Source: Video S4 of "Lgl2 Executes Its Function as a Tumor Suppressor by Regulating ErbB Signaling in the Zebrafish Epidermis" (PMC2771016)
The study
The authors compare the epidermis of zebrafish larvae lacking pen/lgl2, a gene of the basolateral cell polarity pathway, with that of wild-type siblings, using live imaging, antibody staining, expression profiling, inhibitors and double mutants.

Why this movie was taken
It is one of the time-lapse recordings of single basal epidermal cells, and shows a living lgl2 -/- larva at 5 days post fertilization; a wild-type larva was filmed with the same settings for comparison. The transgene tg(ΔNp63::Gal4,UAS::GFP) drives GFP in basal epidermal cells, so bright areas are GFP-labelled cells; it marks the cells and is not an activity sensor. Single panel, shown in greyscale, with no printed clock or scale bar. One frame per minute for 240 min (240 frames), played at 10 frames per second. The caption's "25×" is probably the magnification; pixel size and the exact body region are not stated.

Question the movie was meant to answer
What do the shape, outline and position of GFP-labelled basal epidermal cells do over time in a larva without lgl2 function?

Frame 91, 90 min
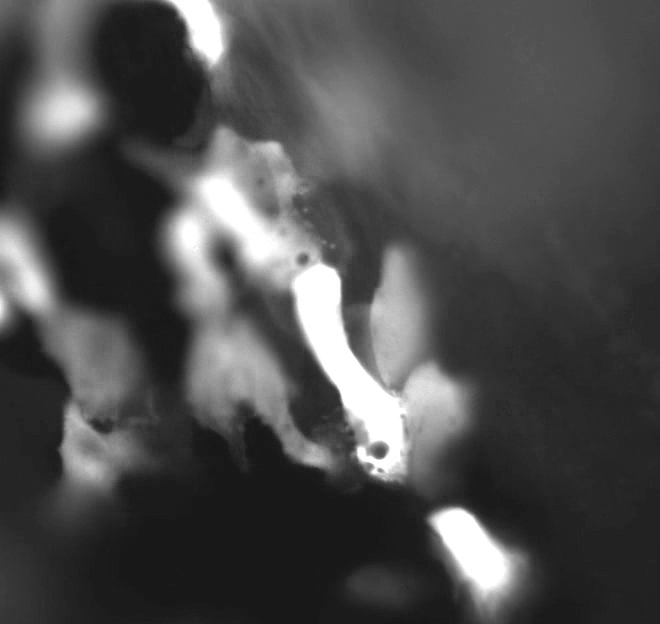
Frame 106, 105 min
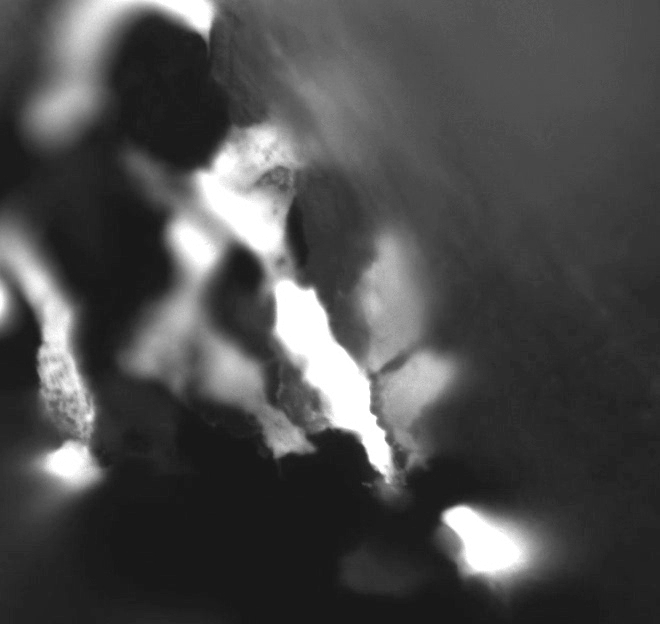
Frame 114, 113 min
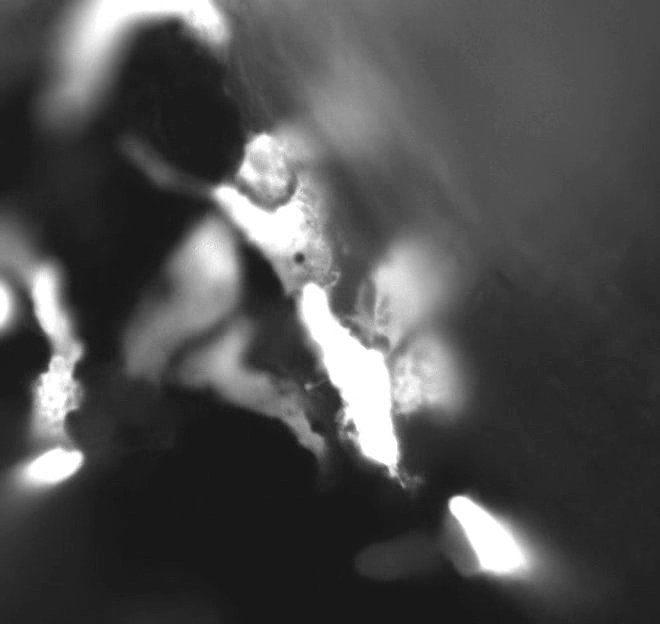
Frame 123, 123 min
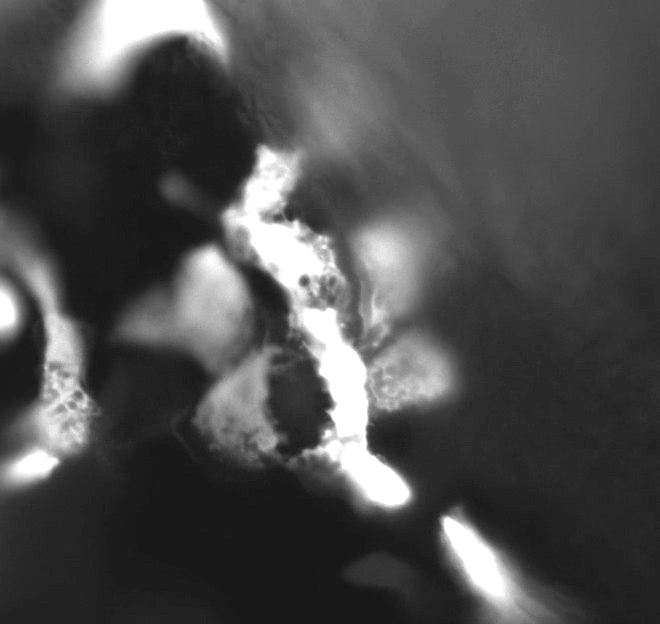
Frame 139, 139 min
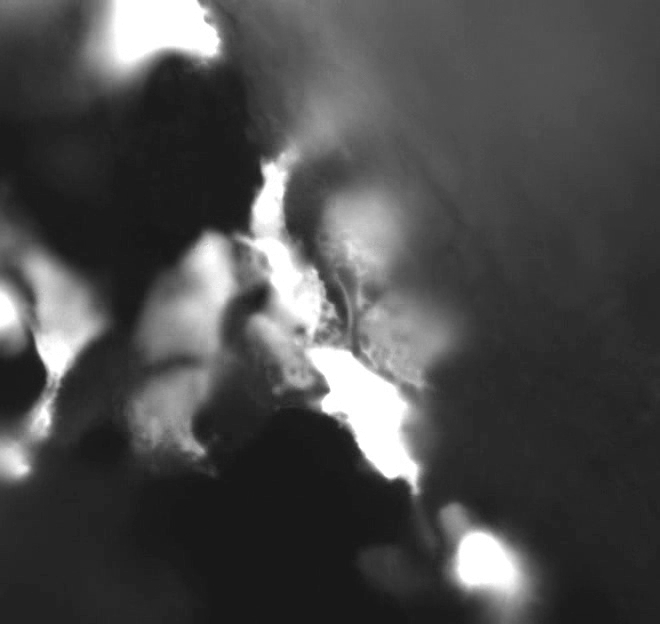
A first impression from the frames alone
Two mutant basal cells advance as a coupled leader-follower pair with synchronous stop-and-go motion. Frames: the follower's round GFP-excluding spot works as a natural tracking mark. In the contact sheets it stays within a small area from about 88 to 116 min, shifts forward between about 116 and 137 min, pauses until about 146 min, then moves on until it is lost near 171 min. The first shift coincides with the leader extending its front and retrieving its rear. By eye, the spot-to-rear distance stays within roughly a twofold range from 88 to 139 min although both travel much farther than that, while the flanking cells shift little. Inference: the contact carries force or a guidance cue, so loss of lgl2 may permit small collective movement and not only dispersal of single cells. The notes say only that the cell behind appears to follow. Alternatives are the follower passively filling vacated space, or both cells responding to a shared cue.

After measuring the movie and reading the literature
Two touching mutant skin cells advance together briefly
In one living zebrafish larva lacking the polarity gene lgl2, one skin cell stayed close behind another for about an hour while both rested and advanced at roughly the same times, until it slid alongside or over the cell in front; this single pair cannot show whether one drives the other.

The tests that would settle the claim come first: cutting the contact, marking junctions or force, and following more pairs. None can be done here, and minute-scale synchrony within the moving phase came out against it. What follows concerns 1 pair in 1 larva.

Basal keratinocytes in lgl2 mutants become motile. Here one cell's dark spot rests until about frame 115, advances to 137, halts and advances again; the rear of the cell in front broadly does the same. The gap ranges from 15 to 42 px, nearly threefold, while spot and rear advance about 65 and 75 px. The rear cell's body moves too, and background drift is under 4 px.

The details are less tidy. The spot arises as a ring in a membrane ruffle at frame 88, so it is a vacuole and can wander; in the pause it swings 20 px sideways. A focus or tissue disturbance covers 142-150. The flanking cells run opposite to the pair. GFP is mosaic, so unlabelled neighbours are invisible and the contact is inferred.

Across rest and movement, 89-141, velocities correlate at 0.71 with zero lag, and none of six other structures matches either cell significantly. Within movement, 108-141, this fails: r=0.35, p=0.18, while two cells not touching the leader reach 0.40 and 0.49 with the spot, also not significant. Removing slow trends leaves 0.33-0.48. The rear moves first in 1 of 3 state changes; the other two are near-simultaneous. After 156 the spot runs forward 48 px while the rear stays put, with the rear cell's lamella around the front cell.

What is seen is temporary proximity with shared rest and movement epochs. The cause is untested. My best guess, about 50%, is a self-motile cell occupying space its neighbour leaves; a force- or signal-bearing contact remains possible, about 25%. The claim does not extend to lgl2 mutant cells in general: the other mutant movie gave no comparable pair, the wild-type cells keep their positions, and neighbour flow correlation was no higher in the mutant than in one wild type.

The source paper already says mutant cells "move as a sheet". The nearest known behaviour is contact-following in Dictyostelium; burned zebrafish keratinocytes move together without evident leaders. What is left is one description of one pair.

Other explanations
1) Mechanical or guidance coupling through the contact, about 25%. For: r=0.71 at zero lag and pair-specific over 89-141; bounded gap; 2 of 3 state changes near-simultaneous. Against: r=0.35 (p=0.18) within movement, no stable lag, detrended r 0.33-0.48, overtaking after 156; a shared border builds in some correlation.
2) Shared cue or tissue movement, about 15%. For: disturbance at 142-150; in 108-141 bottom-right and top-left cells correlate with the spot at 0.40 and 0.49 (not significant). Against: main step 117-137 precedes the disturbance, background drift under 4 px, flanks go the opposite way.
3) Tracking, saturation or projection artefact, about 10%. For: the spot is a vacuole, the leader is saturated, and cells overlap after about 160; labelling is mosaic (Fig. S1), so unlabelled cells may lie between or around the pair and contact itself is inferred. Against: spot clear in most frames, body moves with it.

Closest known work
Nearest: PMC7213982 (passages opened): tail-following at contacts, "contact following locomotion", in Dictyostelium, with contact duration measured after collisions. Same kind of behaviour; differs in organism and in being measured as a class. Left as new: one description in a zebrafish lgl2 mutant, cause untested.
PMC2771016 (opened): same movie, "move as a sheet"; no pair timing found.
PMC11361710 (passages opened): burned zebrafish larvae; basal keratinocytes move as a collective, loosely tied to neighbours, appearing to lack a stereotypical leader-follower dynamic. Same cell type, injured, not lgl2; a caution against calling our cells leader and follower.
PMC8291973 (passages opened): hai1a zebrafish, keratinocyte motility; no pairs in those passages.
PMC10446194 (passages opened): Lgl2 loss and polarity defects in epidermal pre-neoplasm; no pair tracking in those passages.
PMC6110746 and PMC13117676 (abstracts in search only): follower effects on leader emergence; coupling in single-cell trains.

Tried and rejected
Leader-front correlation: zero-lag r=-0.26 (89-144), -0.59 (108-144); peaks near lag 7-8 unstable, and the front mask loses the tip at 123 and 126: no claim. Optical flow did not separate mutant S2 from wild-type S1. First automatic spot track failed after 157, replaced by seeded fits. Specificity test against six other structures is mixed; left-group, far-left and top-left masks jump by 29-56 px, so low correlations there are weak evidence. Fusion or engulfment after 164: saturation in one projection cannot separate it from overlap.

